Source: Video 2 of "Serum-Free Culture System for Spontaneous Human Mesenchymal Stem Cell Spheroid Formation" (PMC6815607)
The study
The authors take human mesenchymal stem cells from umbilical cord, grown beforehand as monolayers in medium with fetal bovine serum, dissociate them with trypsin into single cells, and seed them in different serum-free media to compare how they behave in culture.

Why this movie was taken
It follows cells in L-KSR, which is L-DMEM basal medium with 20% knockout serum replacement (KSR) in place of serum. A companion movie shows cells in MiPS, a richer stem cell medium that also contains KSR. Single panel, greyscale transmitted light, no fluorescent marker. Time-lapse on a BioTek Cytation 5 for 72 hours at 37°C, 5% CO2; 144 frames, so about 30 min per frame if evenly spaced (interval not stated). Passage, seeding density and delay between seeding and the first frame are not stated for this movie. A white scale bar lies at lower right without a readable value; it looks longer in the first frame than in the last, so the magnification may not be constant.

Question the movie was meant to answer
How do the dissociated cells behave and arrange themselves over three days in this medium?

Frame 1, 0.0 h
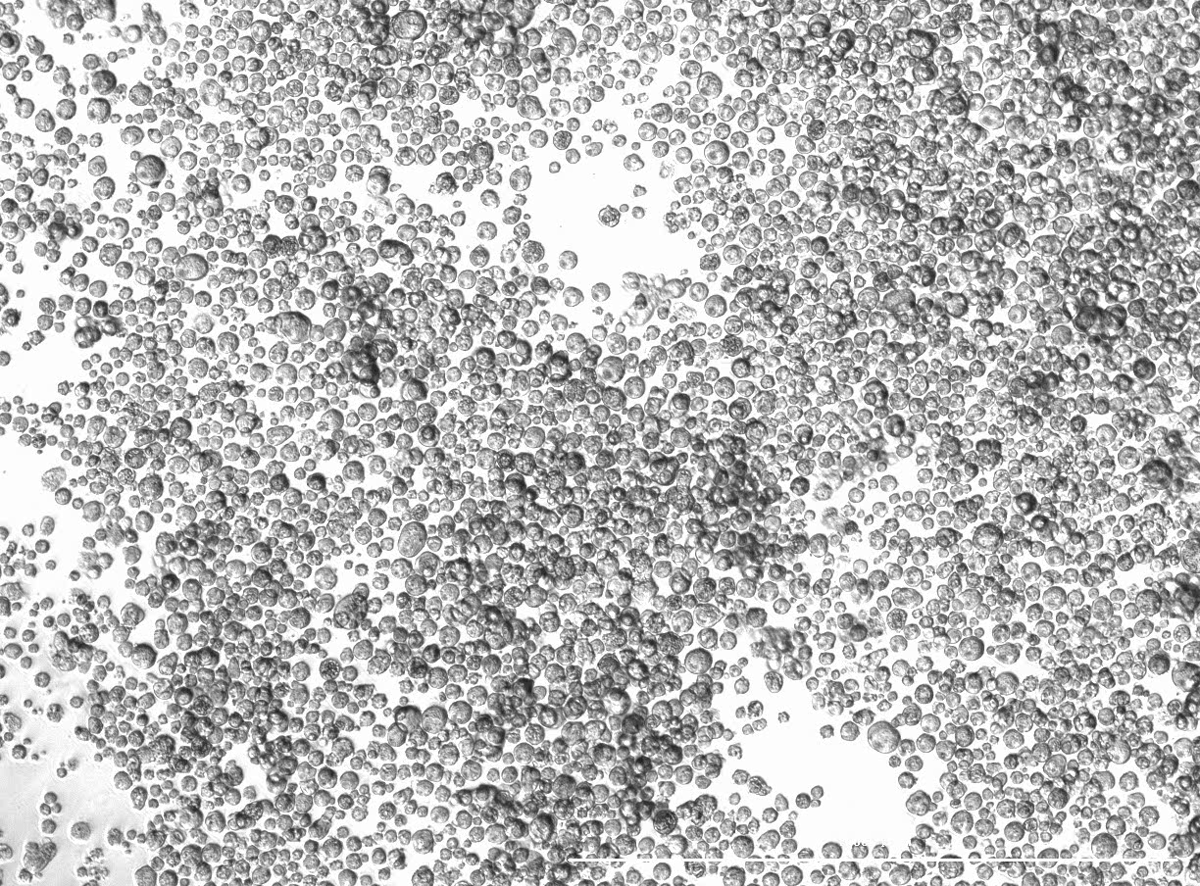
These are umbilical cord mesenchymal stem cells, which as a monolayer are flat, spindle-shaped and held under tension: integrins grip fibronectin and vitronectin on the plastic, and actomyosin stress fibres pull against those grips. Trypsin cuts the adhesion proteins and the matrix around them, so each cell's cortex contracts it into a sphere until it rebuilds its surface receptors. Serum normally supplies much of the adhesive coating for re-attachment. Knockout serum replacement, known mainly for albumin, insulin and transferrin, probably supplies far less, so the experiment sets cell-substrate adhesion against cell-cell adhesion. In other cell aggregates that cohesion comes from cadherins and also from fibronectin that integrins use to glue cells together (PMC2912296). The cells could spread, gather into aggregates, or lose anchorage signalling and die.

At this moment the cells are still in the dissociated state. Nearly all are separate and round, with no spindle shapes or obvious lamellipodia, and they lie crowded, overlapping in places, around a few bare patches. The small dark clumps could be early cell-cell contacts, incomplete dissociation or simple piling. Diameters vary widely, as expected of a heterogeneous culture, and some cells have knobbly outlines, perhaps blebs from a weakly anchored cortex or early injury. A still frame cannot show viability or whether any cell has attached.

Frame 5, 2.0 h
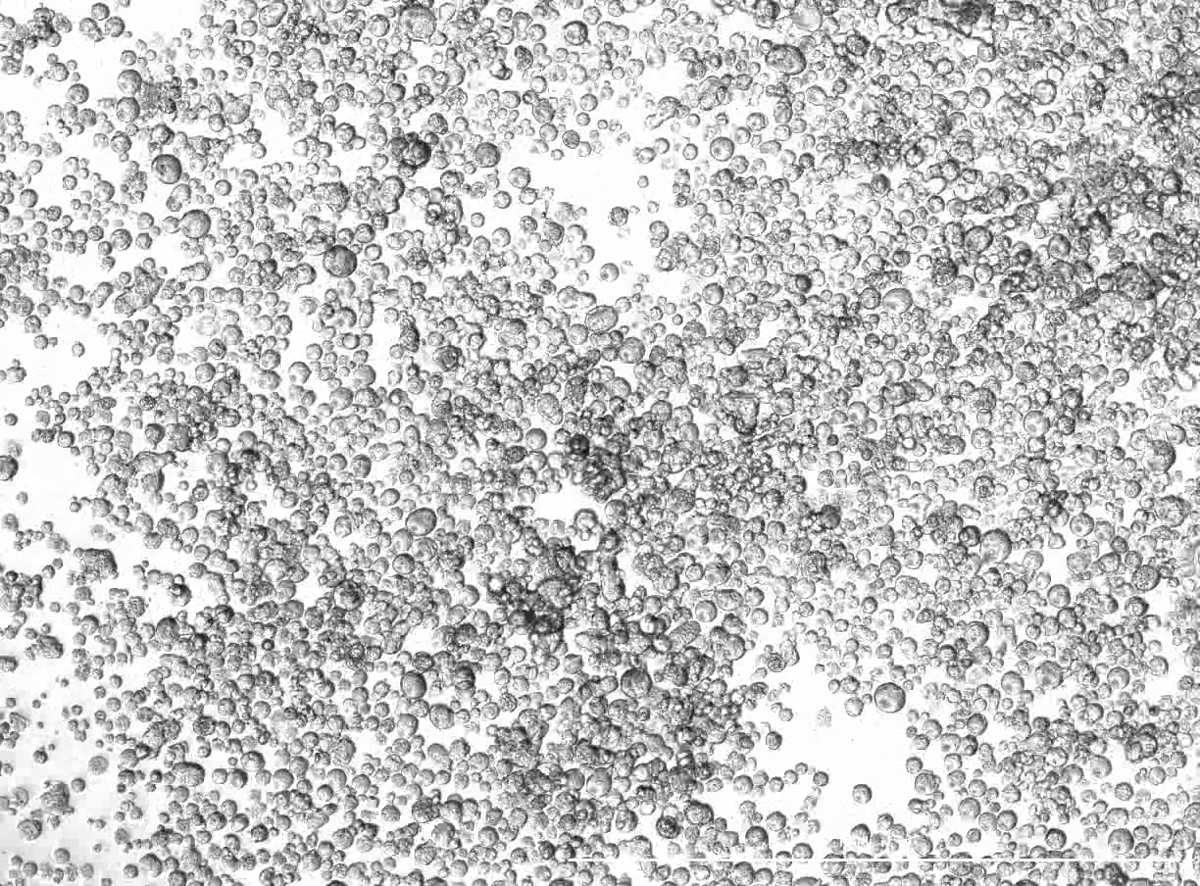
The cells have begun to draw into local aggregates, suggesting that adhesion between neighbours is building faster than spreading on the plastic. In the first half hour most cells change neighbours while the pattern of crowded and bare patches persists, so they were still loose, probably settling or rolling. From 0.5 h most hold their places, shifting by only a fraction of a cell diameter each half hour. Against this quieter layer, separate round cells in the crowded central region become packed into dark, multilayered clumps, and a bare gap opens between two of these, mostly in the last half hour. The gap is therefore a local rearrangement rather than drift of the whole layer.

Cells are probably restoring trypsin-cleaved cadherins to their surface, and crowding brings membranes into contact; cortical actomyosin may then pull the joined cells together, which would tear open the gap where the layer is weakly anchored. Sticky DNA from damaged cells could also bind them, and the unlabelled image cannot separate these causes.

Most cells remain round. A few irregular or elongated outlines could be early attachment or stretched clusters, but no general spreading is visible.

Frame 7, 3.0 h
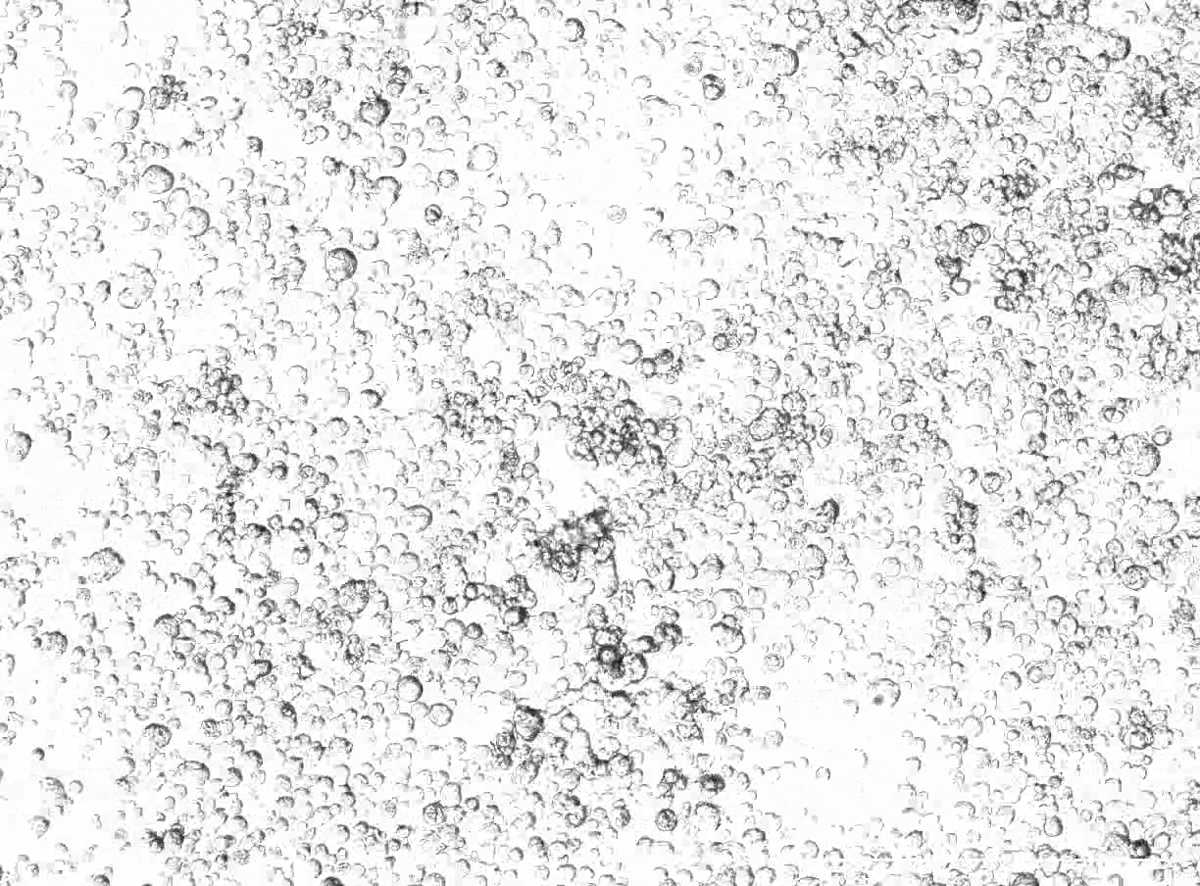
The loose crowd is breaking up into discrete aggregates, as expected if cell-cell cohesion is beating a weak grip on the plastic. In the central region, the clump below the gap draws into a tighter mass and shifts toward the upper clump, while the gap persists. Below it, the formerly continuous packed layer separates into smaller knots with barer ground between. Several large isolated cells barely move, so the clumps are travelling locally rather than drifting with the field.

A plausible mechanism is that recovering cadherins enlarge the contacts while cortical actomyosin rounds up each group, pulling in loosely held neighbours and breaking thin connections. The clumps still show individual round cells, so they are loose gatherings, not compacted spheroids, and passive sticking remains possible.

Most cells outside the clumps are still round, with no general spreading. Their abrupt pallor across the whole field is probably a brightness or focus change and should not be read as cell loss or lysis.

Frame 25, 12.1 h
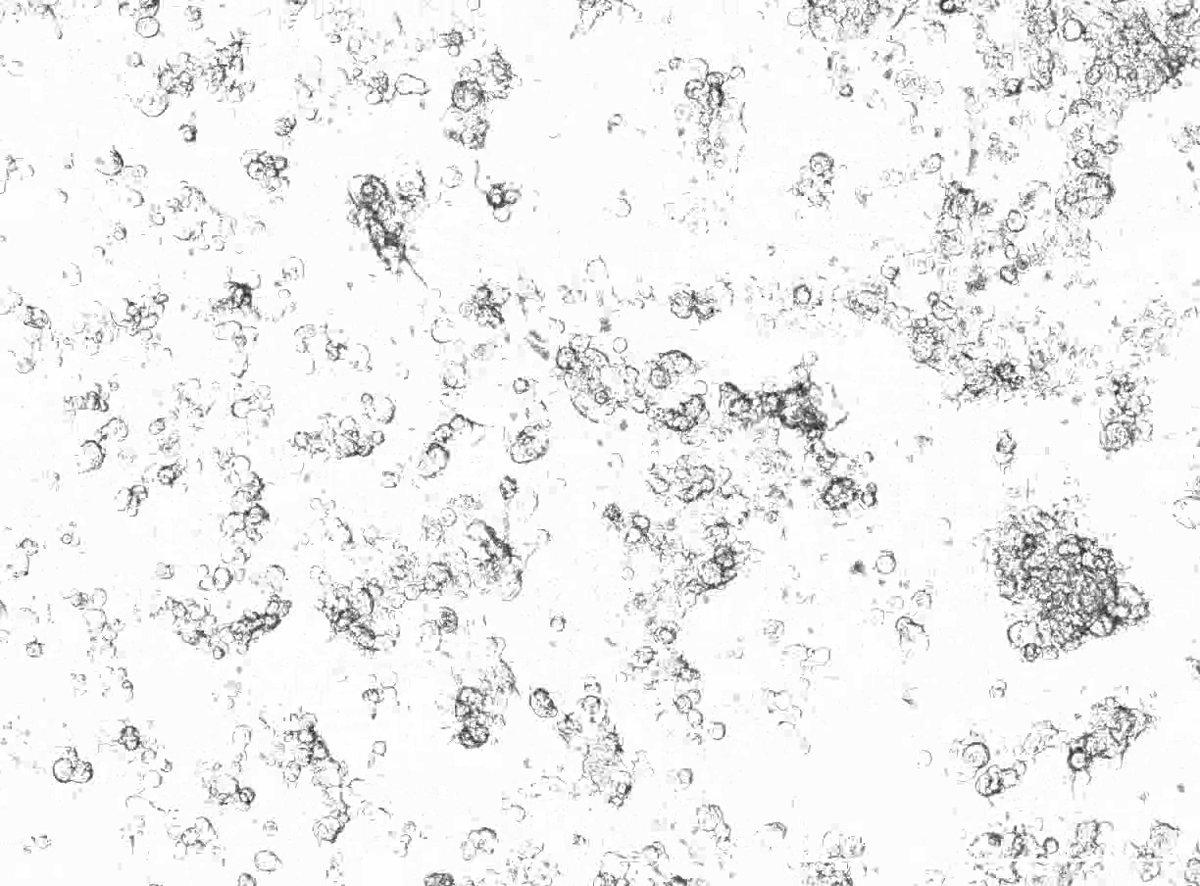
The cells have left their evenly crowded state and gathered into separate aggregates, so cohesion is now clearly outpacing spreading on the plastic. Up to about 6 h most cells are still dispersed. By 9 h bare ground has opened between groups. Near one edge, a broad, loose gathering then draws in over about three hours to a dense, multilayered mass, as expected if cadherin contacts strengthen and actomyosin tension pulls in its border. Its knobbly outline and visible round cells show that it is not yet a smooth spheroid.

Aggregation is not one-way: the early central clumps open and rearrange, and a later central cluster becomes looser, so they were not stable seeds as my last note might suggest. Contacts there are probably still weak, or pulled apart by neighbours.

A few clusters carry thin, tapered extensions, perhaps processes gripping the plastic and helping to tow them. Fewer single cells remain. Joining clusters explains much of this, but floating out of focus or death could contribute, and the small specks may be debris.

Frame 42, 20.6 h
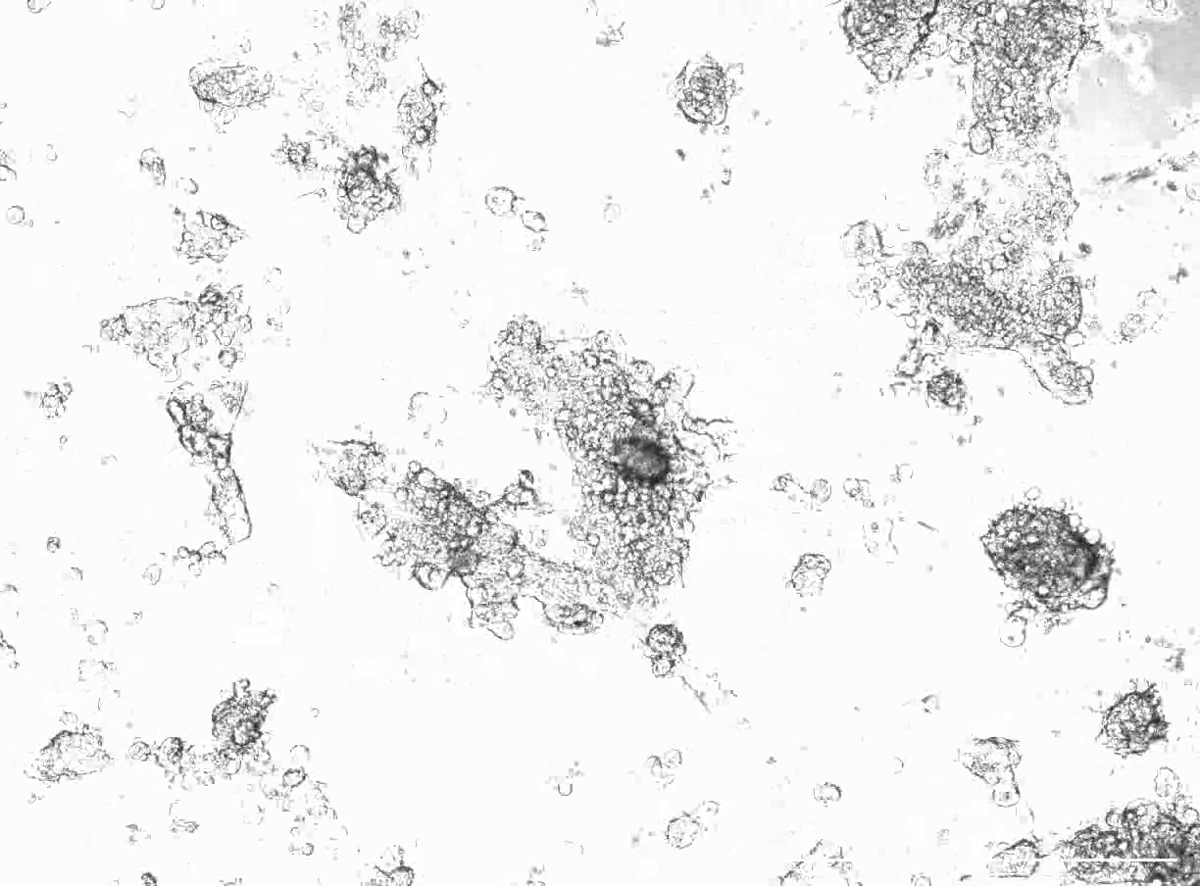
The small groups are now merging into a few large aggregates, so cohesion is acting between clusters as well as single cells. In the centre, a two-lobed clump rounds into one dense knot by about 17.6 h, as expected when strengthening cell contacts and cortical tension make a group behave like a cohesive droplet. Looser cells gather around this knot. A second group draws together nearby, and by 20.6 h the two form a continuous horseshoe around bare ground. Some of the last apparent tightening could be focus.

Beyond the horseshoe, scattered groups join from about 15 h into a broad sheet with a loose neck, and its free border is drawn into straight and concave edges running to pointed corners. Such edges fit a contractile sheet still held at a few anchors. The dense mass near the edge instead condenses in place, with fewer loose cells on its border, while the cluster below it becomes rounder. Thickness explains the darkness, though dead cells inside cannot be excluded.

The cluster that bore a tapered process at 12.1 h rounds up by 13.6 h, yet the process stays stretched to the same spot until about 14.6 h, so this hold on the plastic outlasted the rounding before it failed. The ground between aggregates clears steadily, mainly, it seems, by recruitment, although some cells may have detached or died.

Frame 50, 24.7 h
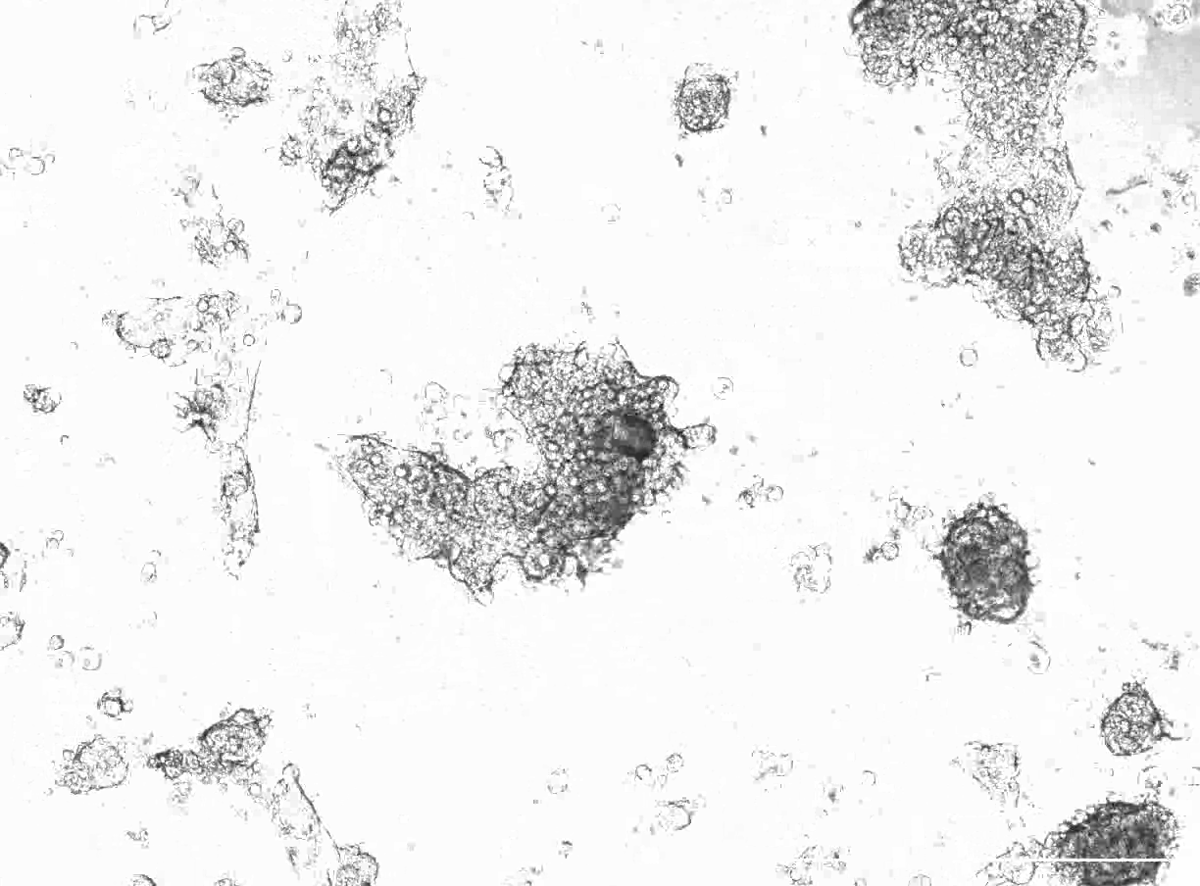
The aggregates are tightening under tension, and this interval shows that some still grip the plastic. Through 23.7 h the central horseshoe keeps one corner drawn out to a small cluster, with a straight margin leading to it. By 24.2 h that corner has pulled in, the lower border has rounded, and a dense, multilayered rim has formed beside the old knot. Slow loading followed by recoil within half an hour fits actomyosin contraction overcoming a weak integrin-based anchor, though a disturbance of the dish could also have freed it.

The dense mass beside it becomes a compact, better-bounded oval by about 22.7 h, then changes little. The large spread mass above that oval shortens its side lobe while keeping concave edges, as a contractile sheet does between anchors.

Elsewhere, small groups join into strands with straight edges, probably stretched between attachments. Cohesion dominates, but local anchorage persists.

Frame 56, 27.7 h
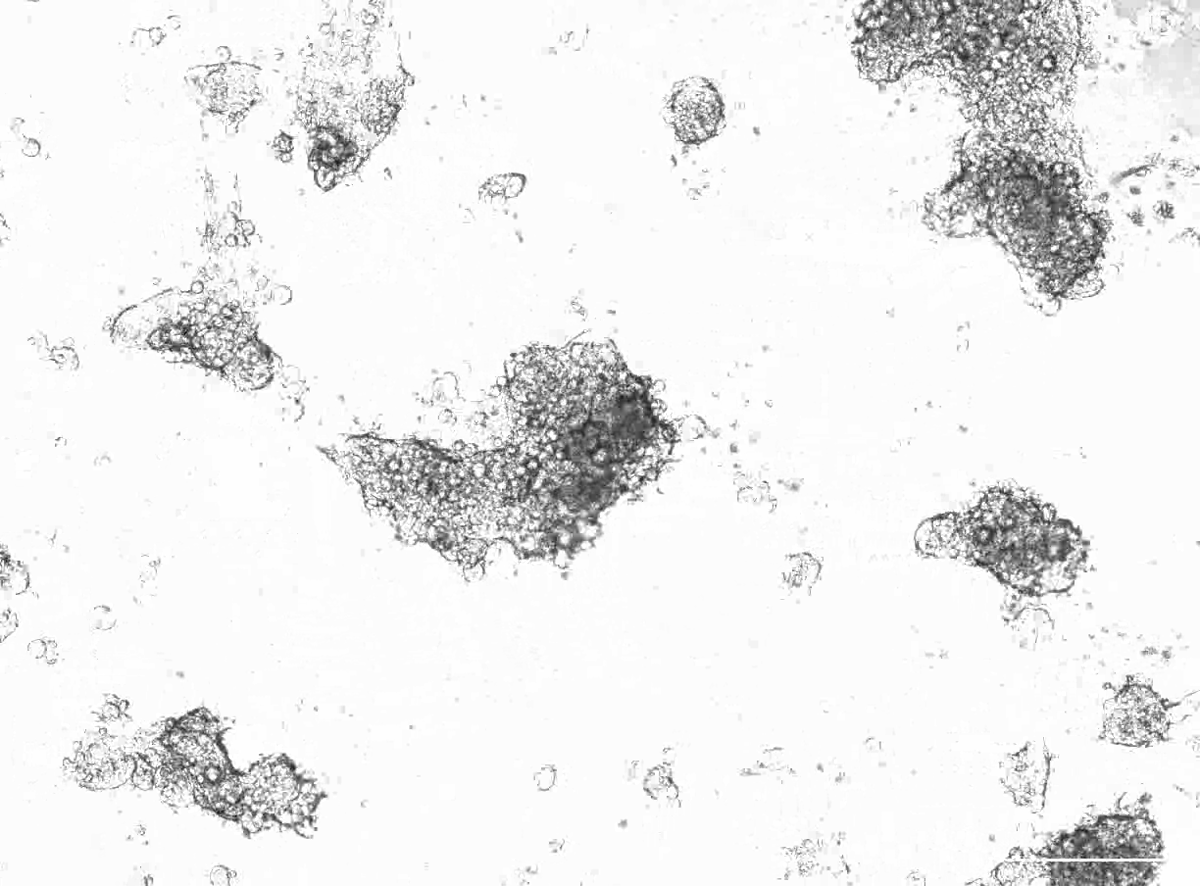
Strands stretched between anchors are now failing and recoiling into clusters, which supports the idea that local grips on the plastic had been holding back contraction. The strand near the lower edge shortens between 25.2 and 26.2 h, bringing its two end groups together as one two-lobed cluster. The long strand beside the central horseshoe stays stretched until 27.2 h, with a fine, straight process running along it, then collapses within half an hour into a compact cluster with one corner still drawn out. Such delayed, sudden failure fits actomyosin tension exceeding a few weak integrin contacts. The two collapses happen at different times, making a single disturbance of the dish an unlikely cause.

The compact oval, which I had described as settled, is not: after 26.2 h it becomes lobed and takes in the loose cells beside it, so its cell contacts can still rearrange. The large mass draws its lower tip upward and thickens, while the horseshoe keeps a pointed, probably anchored, end.

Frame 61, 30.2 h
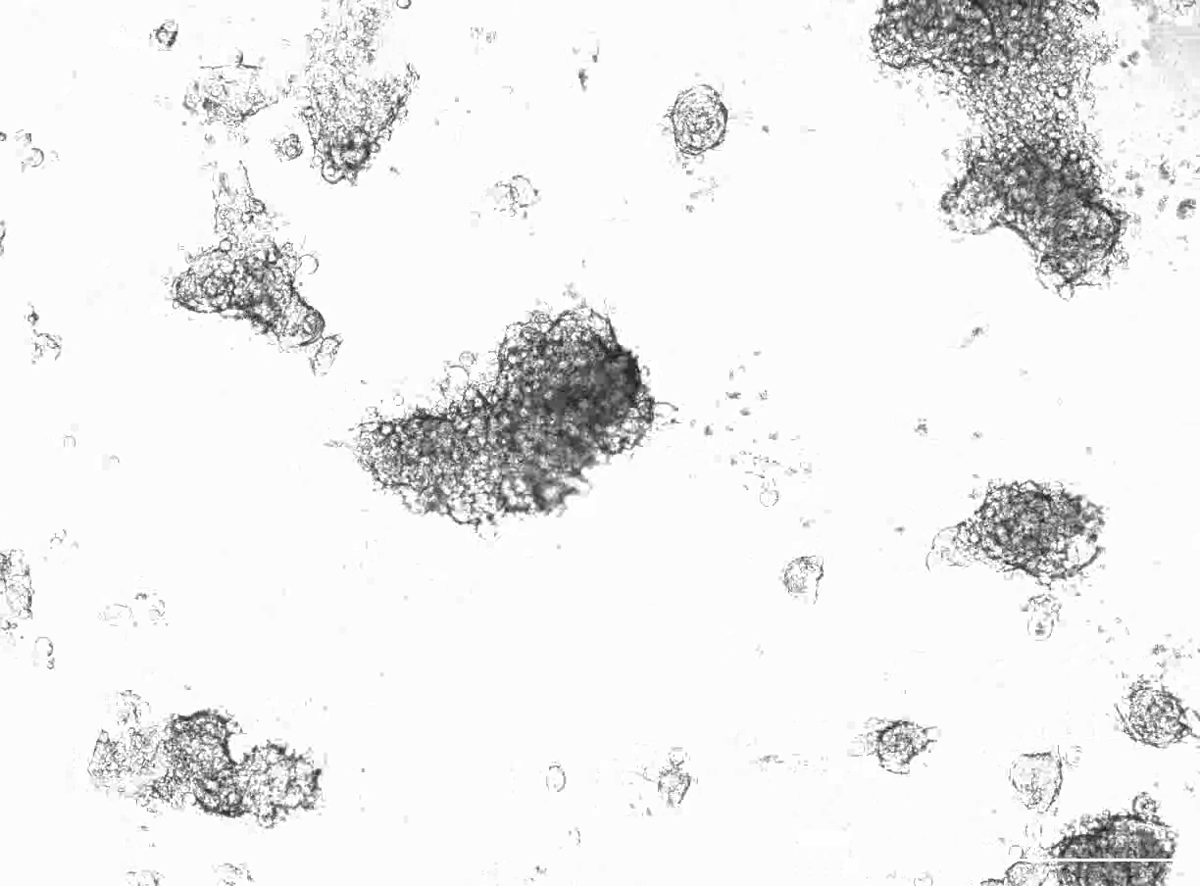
The central horseshoe is contracting from a spread, multilayered sheet into a thicker body. Its pointed end blunts by 28.7 h and draws inward by 29.2 h, with a few fine lines beyond the tip that may be retraction fibres left on the plastic. Its lower border then keeps lifting, the notch between its arms flattens, and its dark zone spreads as its outline shrinks. This gradual shortening fits actomyosin tension steadily stacking cohesive cells once the anchor gives way. Shrinkage by cell death is possible, but no obvious shedding accompanies it.

The neighbouring cluster loses its drawn-out corner by about 29.2 h, yet stays tethered to the thin strand above, so its anchors fail one by one. The oval's side lobe thins to a faint tail while its body rounds. The large mass keeps its loose neck.

A small rounded aggregate appears in formerly bare ground at 29.7 h and stays there. It probably settled from suspension, showing that some groups float and that cleared ground need not mean recruitment or death.

